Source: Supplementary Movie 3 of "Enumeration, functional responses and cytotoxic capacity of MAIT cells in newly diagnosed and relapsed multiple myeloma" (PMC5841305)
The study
The authors examine MAIT cells (T cells that recognise vitamin B-related antigens presented by MR1) in multiple myeloma patients, and test in culture how expanded human MAIT cells behave towards myeloma cell lines. Purified human NK cells serve as a comparator.

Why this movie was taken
It is one of two movies (3 and 4) cited for NK cells co-cultured 1:1 with target cells. The targets are RPMI-8226 myeloma cells or K562 cells; the text does not say which are in this file. Effector cells are loaded with Fluo-4 (green, brighter when calcium rises; loading is described explicitly only for MAIT cells). Propidium iodide in the medium labels cells with leaky membranes. Single view, brightfield/DIC with fluorescence overlaid, Leica SP5 confocal, 40x air objective, 37 °C. The printed clock (min:s) runs from 00:00 to 41:00, about 30 s per frame over 83 frames (methods state 20 s). No scale bar is visible in the frames supplied.

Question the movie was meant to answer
How do effector and target cells behave when they meet, does effector calcium or target shape change, and when?

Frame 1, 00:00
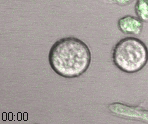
Two players share this dish: large, round tumour targets, either RPMI-8226 or K562, and smaller Fluo-4-loaded cells, presumably the NK effectors. From other work, an NK cell crawls over a target and weighs activating ligands against inhibitory HLA class I, which K562 largely lacks. If activation wins, PLC-gamma signalling empties calcium stores and opens ORAI channels. The sustained calcium rise supports release of perforin and granzymes into the synapse. The target may then round up, bleb or swell, and propidium iodide enters once its membrane leaks. The experiment asks whether and when contact produces these steps.

At the start, both targets look intact, with smooth outlines, granular interiors and no evident propidium iodide signal. One stands alone, a useful reference until an effector reaches it. The other lies just beneath an ovoid effector, close enough that contact may be starting, though no flattened interface is clear. The effectors differ: compact ones carry stronger Fluo-4 signal, while an elongated one below, with a shape suggesting migration, is dimmer. Because Fluo-4 brightness also depends on dye loading and cell thickness, this difference does not yet show that the compact cells are activated; each cell's change over time will be more informative.

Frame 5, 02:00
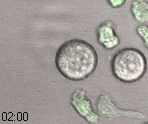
The effectors are searching rather than killing: they crawl, change shape within 30 s and make no lasting synapse. The effector above the smaller target pushes a lobe toward it at about 01:00, then elongates and appears to move off sideways, so the possible contact noted earlier was brief at most. Probably its activating signals never crossed the threshold that stops migration, or the membranes barely touched.

Two more effectors appear, one between the targets and one below them, each preceded by a blurred shadow, so they probably settled into the focal plane. The lower one arrives compact and bright, then stretches and dims; thinning could explain that as well as falling calcium. The dim effector now has a broad body and a thin tail, fitting amoeboid crawling, in which actin extends the front and myosin retracts the rear. No calcium rise can be tied to contact, and both targets remain round, without visible blebs or propidium iodide entry.

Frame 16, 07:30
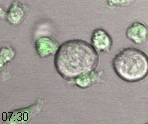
An NK cell has stopped searching and engaged the larger target, and its calcium very probably rises as it does so. By 04:00 a dim effector, probably the thinner of the two crawlers below, is pressed against the target's underside, still trailing a tail. By 04:30 its summed Fluo-4 signal has about tripled; it then loses the tail and rounds up into a dent in the target. That order fits receptor signalling opening calcium entry and halting migration. Rounding and a focus shift at 04:00 add some brightness, but neighbouring effectors change far less. The signal is still high at 06:00, then falls to about a third by 07:30 as the cell sends thin protrusions along the target, so this first rise lasts about two minutes.

Two more effectors reach the same target at about 06:00, but neither brightens on contact; the left one was already bright before touching. The target's surface flattens and its border thins beside the first effector, suggesting mechanical deformation or early cortical weakening. Propidium iodide entry is not evident, and the smaller target remains intact and unengaged.

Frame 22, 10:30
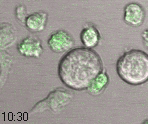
The first NK cell stays on the larger target, and its signalling is probably intermittent. Its summed Fluo-4 signal doubles between 07:30 and 08:30 as it withdraws its protrusions and rounds into the target, falls to about a third by 10:00 as it spreads along the surface, then recovers by 10:30. Repeated calcium entry as receptors engage and disengage could explain this, though thickness and focus change too. The rise seen earlier was therefore the first of several.

The cell also shifts from the target's underside up its flank, so the contact is mobile rather than a fixed synapse. The target's outline becomes round again where the effector leaves and flattens where it now sits, which favours reversible pressing over cortical weakening.

The upper effector slides along the target without a sustained brightening, while the left one loosens its contact with its signal little changed; touch alone seems insufficient. A dim crawler approaches from below. Neither target shows clear blebbing or propidium iodide entry, so no killing is evident.

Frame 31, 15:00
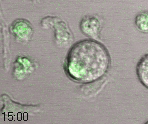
A second NK cell now engages the larger target and shows a clear contact-linked calcium rise, while the first stops signalling without leaving. The first keeps its signal at 11:00, then dims by 11:30 as it flattens into a thin sheet along the target's flank and underside. Thinning alone could lower its Fluo-4 signal, but the renewed brightening seen earlier does not return.

On the opposite side a dim, thin crawler touches the target by 12:30, and by 13:00 its summed Fluo-4 signal has about tripled, before it rounds up by 14:00. This order, signal first and rounding second, fits calcium entry and then a motility stop better than a change of shape alone. A second, higher peak comes at 14:30 as it stretches along the target's border, which is drawn out around it. By 15:00 the effector lies within the target's outline and its signal is falling. It probably slid over or under the target; entry into it, known for NK cells as emperipolesis, is possible, but one focal plane cannot decide.

The upper effector keeps only a narrow tether, and the lower crawler leaves. The larger target's interior looks coarser, perhaps early stress or focus, without clear blebbing or propidium iodide entry. An effector sits on the smaller target at 11:30–12:00 without brightening.

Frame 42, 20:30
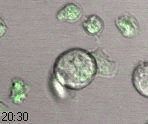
The second NK cell has probably climbed over the larger target rather than entered it, and its calcium signal has subsided. Its Fluo-4 falls to less than half the 14:30 peak by 15:30–16:00, while it becomes a compact, glaring body inside the target's outline. A blurred part of it hangs outside by 17:30, and most of it by 18:30, still touching. Leaving this way argues against stable emperipolesis. Its white glare is largely transmitted light focused by an out-of-plane cell, so it is not evidence of rising calcium.

The effector above and left of the target touches it by 16:00, draws in its tail and brightens modestly by 18:00, though rounding also concentrates the dye. By 18:30 it dims and presses onto the target; at 19:00 it lies along the upper border, at 19:30 a Fluo-4 crescent covers the opposite shoulder, and by 20:30 a thin, dim cell stands there. This sequence suggests one cell crossing the target, with perhaps a brief calcium rise at 19:30, because the first NK cell is still a thin veil below at 17:30. The tethered effector detaches by 18:30.

These contacts remain mobile, suggesting that adhesion and signalling are not locking a lasting synapse. The target stays round, without clear blebbing or propidium iodide entry, and its coarse interior has not progressed to visible damage.

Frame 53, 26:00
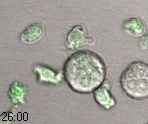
The NK cells keep making mobile, mechanically loaded contacts, without visible killing. The glaring cell resolves by 21:00 as an intact, Fluo-4-bright effector outside the larger target, further supporting climbing over emperipolesis. By 23:00 only a narrow neck joins it to the target; it regains closer contact by 24:00, then stretches out. Adhesion, probably through LFA-1 and ICAM-1, seems to hold while actomyosin pulls. The target is drawn into a blunt point on its opposite side at 22:30, where a thin cell sheet trails, but is round again by 26:00, so its cortex recoils elastically.

The largest Fluo-4 rise of this interval is in an effector touching neither target: its summed signal climbs about threefold from 22:30 to 23:30 and is back near its start by 24:00. A calcium transient is likely, but no visible target contact explains it.

A compact effector, probably the thin cell after rounding up, contacts the smaller target at 23:00, bridges both targets at 25:00, dents the larger one at 25:30 and still holds it at 26:00, without a clear Fluo-4 rise. The smaller target shows a curved internal boundary, perhaps a nucleus or vacuole, but this region was largely out of view before. Neither target shows clear blebbing or propidium iodide entry.

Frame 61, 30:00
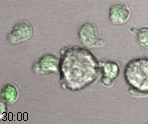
The larger target's surface now changes in a way that may be the first sign of injury. Still smooth at 26:00, it puckers beneath the upper effector by 28:30, then by 30:00 becomes angular and rough, with small beads along the flank facing the left NK cell. Cortical contraction and early blebbing could produce this, but the interior has not swollen and propidium iodide entry is not evident, so death is unproven. Some of the fringe may be NK membrane: a thin sheet lay over that shoulder from 27:30. Pulling through attached effectors could explain the corners.

The left NK cell pinches into two lobes at 27:30, becomes compact against the target by 28:00–28:30, then spreads by 30:00. Its summed Fluo-4 signal rises by only about a third at 28:00, which rounding and glare could explain, so no strong calcium rise accompanies the puckering. A faint signal over the target itself, present from 26:00, fades by 28:00; it probably marks a thin effector above or below, so some contacts may be hidden. The right NK cell shuttles between targets, flattening on the larger at 28:30, held by only a thread at 29:00 and by a neck at 30:00. A very thin, dim crawler appears at 29:00 and nears the smaller target, which stays smooth.

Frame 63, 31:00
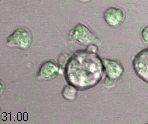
The larger target is now blebbing, which makes injury much more likely than simple pulling by NK cells. At 30:30 a clear bulge stands on its upper shoulder, its flank facing the right NK cell bulges, and a pale sphere appears at its lower edge. By 31:00 the shoulder and lower bulges are smooth and almost free of granules, and fainter ones may lie on the left shoulder. The lower bleb forms with no NK cell beside it, so the NK-membrane explanation weakens. Probably the contracting cortex drives cytosol out where membrane detaches. Perforin-induced calcium entry or caspase-activated ROCK1, which drives blebbing in other apoptotic cells (PMC8087448), could cause this, but neither is measured.

The target's body becomes round and does not swell; it is slightly narrower than at 26:00. Bright patches inside may be vacuoles or focused light. Propidium iodide signal is absent, but it has been absent from every cell and fragment so far, so there is no positive reference and the membrane's integrity is untested.

The left NK cell brightens only slightly as it compacts; the right one detaches, then re-contacts the target. Neither shows a distinct calcium burst, and the trigger contact remains unidentified.

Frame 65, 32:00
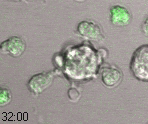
The larger target's blebbing is now dynamic across its whole surface, fitting an active, apoptosis-like contraction rather than sudden lysis. By 31:30 the upper bleb has become a small, dense-looking sphere and another has appeared beside the right NK cell. By 32:00 the bulges are arranged differently, with new ones on the left flank and right shoulder. Such turnover probably needs ATP and myosin: cytosol inflates detached membrane, then rebuilt actin cortex pulls it back. The lower bleb hangs on a thin stalk and may be pinching off as an apoptotic body. The target's body becomes angular without swelling, and propidium iodide signal is still absent everywhere.

The left NK cell stretches away on a beaded tether and dims, while the right one rounds up without brightening. In other work, NK cells release targets as caspases activate, so disengagement is plausible here. The strongest new Fluo-4 rise, about threefold at 32:00, is in an effector touching neither target, probably the same cell that flashed at 23:00–23:30, so calcium rises need not require visible target contact.

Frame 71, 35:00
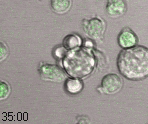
The dying target moves from rapid surface turnover into a rounder, condensed state. It remains broad and angular until 33:30, then its body rounds up by 34:30 and by 35:00 is nearly a fifth narrower than before blebbing, while the blebs become large, smooth spheres that mostly stay put. Probably volume loss and actomyosin contraction push cytosol into blebs whose cortex is no longer rebuilt efficiently. The stalked lower bleb regains a broad attachment by 32:30, so my suggestion that it was pinching off was premature. Shrinkage with blebbing fits apoptosis better than lytic swelling; the absence of propidium iodide signal adds little, since no cell in view has ever shown any.

The left NK cell re-contacts the target by 34:00, so its disengagement was not final; the right one leaves. The strong Fluo-4 rise at 32:00 drops by 32:30, and was therefore brief.

A different effector crawls to the intact neighbour and, by 35:00, rounds against it as its Fluo-4 signal about doubles. A contact-linked calcium rise is plausible, although rounding adds some signal and the gain is smaller than the threefold rises on the larger target at 04:30 and 13:00. That neighbour remains smooth.

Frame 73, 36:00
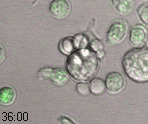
The dying target is still mechanically active, so my view that it had settled into a more condensed, static state was premature. By 35:30 its body is drawn into a wedge toward the lower bleb, and by 36:00 it is round again with two separate bulges there. Probably the remaining actomyosin contracts unevenly, driving cytosol through weak points in the cortex, then relaxes. The lower bulges become paler, perhaps because their contents are diluted, although focus also affects this. Without any propidium iodide signal in the field for comparison, whether the membrane leaks remains open.

The effector that brightened on the intact neighbour has dimmed and elongated by 35:30, pulling back from the surface, then appears to touch it again by 36:00 without renewed brightening. Its calcium rise was therefore probably brief, and that target remains smooth. The left NK cell stretches but keeps its front against the dying target, and a thin, nearly unlabelled process, probably an effector's membrane, trails from the opposite shoulder.

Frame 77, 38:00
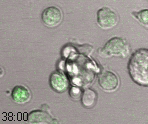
The dying target keeps remodelling its surface while its interior grows more uneven, consistent with advancing apoptosis. The crowded blebs on its upper surface regroup, leaving one large, pale sphere by 37:30 that becomes smaller and brighter by 38:00. Cortex probably still contracts beneath some blebs, although focus affects their brightness. The body turns angular again and gains bright patches, perhaps vacuoles or condensed contents acting as lenses. Membrane leakage still cannot be judged from the missing propidium iodide signal.

The left NK cell draws in its tail by 36:30 and stays rounded against the target. Its Fluo-4 signal rises by about half between 36:00 and 37:30, which could reflect calcium entry or thickness. The right one separates from the lower bleb by 37:00, then meets the target's flank without brightening. The trailing process now looks like part of a very thin, almost unlabelled cell: it spreads outward at 37:00 and folds back over the target by 38:00. The brightest effector remains unattached, as it has since it entered near 08:00; such steady brightness more likely reflects heavy dye loading or persistently high calcium than target engagement. The visible part of the neighbouring target stays smooth.

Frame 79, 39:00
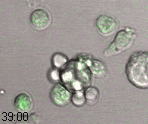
The dying target is still being reshaped by its own contraction and probably by pulling from attached NK cells. By 38:30 its flank is drawn into a beaded point toward the right NK cell, and by 39:00 the body is round again while that cell has moved up onto the shoulder. The blebs keep changing too: the upper-left one stands out further, and the lower-right one is smaller and closer to the body. Such continued shape change argues against collapse, but whether the membrane leaks is still not shown.

The thin cell gathers into a compact cap on the upper shoulder, where Fluo-4 becomes visible. This suggests it is a loaded effector whose thinness hid the dye, so "almost unlabelled" was probably misleading; a calcium rise is not required. The left NK cell broadens by 39:00 and loses only a little signal while staying attached, and the unattached bright effector keeps nearly all of its own, so contact does not predict signal here. The neighbouring target remains smooth.

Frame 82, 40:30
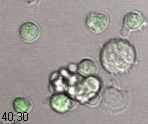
The dying target now shifts its contents in bulk instead of only turning over small blebs. Its flank away from the left NK cell bulges by 40:00, and by 40:30 the body has two lobes, the larger enclosing a ring-shaped structure, perhaps a vacuole or an overlapping bleb. Probably cortex contracts on the crowded, bleb-covered side and pushes cytoplasm into the weaker one. Early swelling could also enlarge this side and cannot be excluded without a working leak signal.

The left NK cell's Fluo-4 signal is about half again as high at 40:30 as at 39:30. This could be a late calcium rise, but its darker rim suggests a focus change contributes. The right NK cell rounds up without clear brightening.

The neighbouring target, displaced toward the dying one, is no longer uniformly smooth: its lower edge becomes ragged by 40:30. A broad, pale body lies against that edge at 40:00 and has moved clear of it by 40:30, with almost no Fluo-4 signal. It is probably a thinly spread effector crawling away, though an out-of-focus cell is possible, so injury to the neighbour is unproven.

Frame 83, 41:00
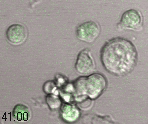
The dying target ends the movie partitioned by its own contraction: two smooth lobes bulge at one end, while several large blebs crowd a narrow, bright core at the other. Probably cortex tightened between these regions and pushed cytoplasm into both; fragmentation into apoptotic bodies could follow, but no piece clearly separates. A faint Fluo-4-like signal in the end lobe, roughly twice what the target usually shows, could be transferred dye, an overlapping effector or autofluorescence. Shrinkage and ten minutes of orderly blebbing favour apoptosis-like death over early lysis. Propidium iodide never marks any cell in this field, so its absence from the target does not show that the membrane is intact.

The left NK cell slides along the target's underside and stays bright, so a late calcium rise remains possible. The right one moves off the shoulder and becomes pear-shaped, resuming motility without brightening. The pale body beside the neighbour is gone, but that target's lower border stays thin and slightly fuzzy where the body had been. This may be focus or leftover effector membrane; the cell is still round and unblebbed, so injury is not shown.

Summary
NK cells crawl over targets and integrate activating and inhibitory signals. In other work, sustained calcium entry supports perforin and granzyme release. Here, effectors search at first (00:00–02:00), then one engages the larger target by 04:00 and its Fluo-4 signal triples by 04:30, before it rounds up fully. A second touches by 12:30 and triples by 13:00. Several more follow, but their contacts are mobile: they slide, stretch on tethers, probably climb over the target (15:00–18:30), and sometimes shuttle between targets. Signals last minutes and fluctuate rather than staying high. The larger target deforms and recoils, remaining without clear blebbing until it roughens at 28:30–30:00.

Clear blebs appear at 30:30–31:00 and keep remodelling, while the body narrows by nearly a fifth by 35:00. Actomyosin probably squeezes cytosol into membrane detached from the cortex, and by 41:00 the target is divided into lobes and clustered blebs. This looks like apoptosis. Propidium iodide marks no cell anywhere in this movie, so membrane integrity is untested. The neighbouring target, contacted less in the visible frames, stays round and unblebbed. At least one NK cell remains on the dying target to the end.

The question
Largely answered for behaviour, not for cause. Effectors make repeated, mobile contacts, and target shape changes clearly: blebbing starts at 30:30, about 26 minutes after the first firm contact, and continues to 41:00. Contact-linked calcium rises are clear at 04:30 and 13:00 on the larger target and plausible at 35:00 on the neighbour, where the signal doubles and fades within 30 s. Rounding, thickness and focus also alter Fluo-4 brightness, and typical effector signal falls later in the movie, perhaps from dye loss. Other contacts produce no clear rise, and no strong burst in a visibly attached effector immediately precedes blebbing. NK killing is the likely cause, but the responsible contact is unidentified, degranulation is unmeasured, and spontaneous death cannot be excluded without targets cultured alone. Completed lysis is not shown.

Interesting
1. The larger target blebs only after many mobile contacts, and 17 minutes after the last clear threefold calcium onset in a cell touching it. Sublethal hits may add up, as shown for cytotoxic T cells (PMC8410835), or one early hit may act slowly, or the targets may differ in sensitivity. In the companion NK movie one effector stays attached and bright, and distinct blebs also appear about half an hour after contact. Confidence is low, with two targets here and an incomplete contact history. A caspase or granzyme reporter, a perforin inhibitor and target-only controls would test this.

2. Blebs turn over for about ten minutes as the body shrinks, suggesting contractile apoptosis. Whether the membrane holds is unknown: no propidium iodide signal is seen in any cell, so the dye may not be displayed. In the companion NK movie a blebbed target shows faint dye only about half an hour after distinct blebs, so this recording may simply end too early. Annexin V, ROCK inhibition, a lysed-cell dye control and longer imaging would help.

3. One effector, probably the same cell, flashes about threefold at 23:00–23:30 and again at 32:00 while touching neither target, and another stays bright and unattached from about 08:00 to the end. The flashes could be calcium signalling from soluble cues or contacts outside the focal plane; the steady cell may be heavily loaded. Confidence is moderate that the flashes are real, low for their cause. Ratiometric calcium imaging in three dimensions, with NK-only controls and calcium-channel blockade, could separate these.

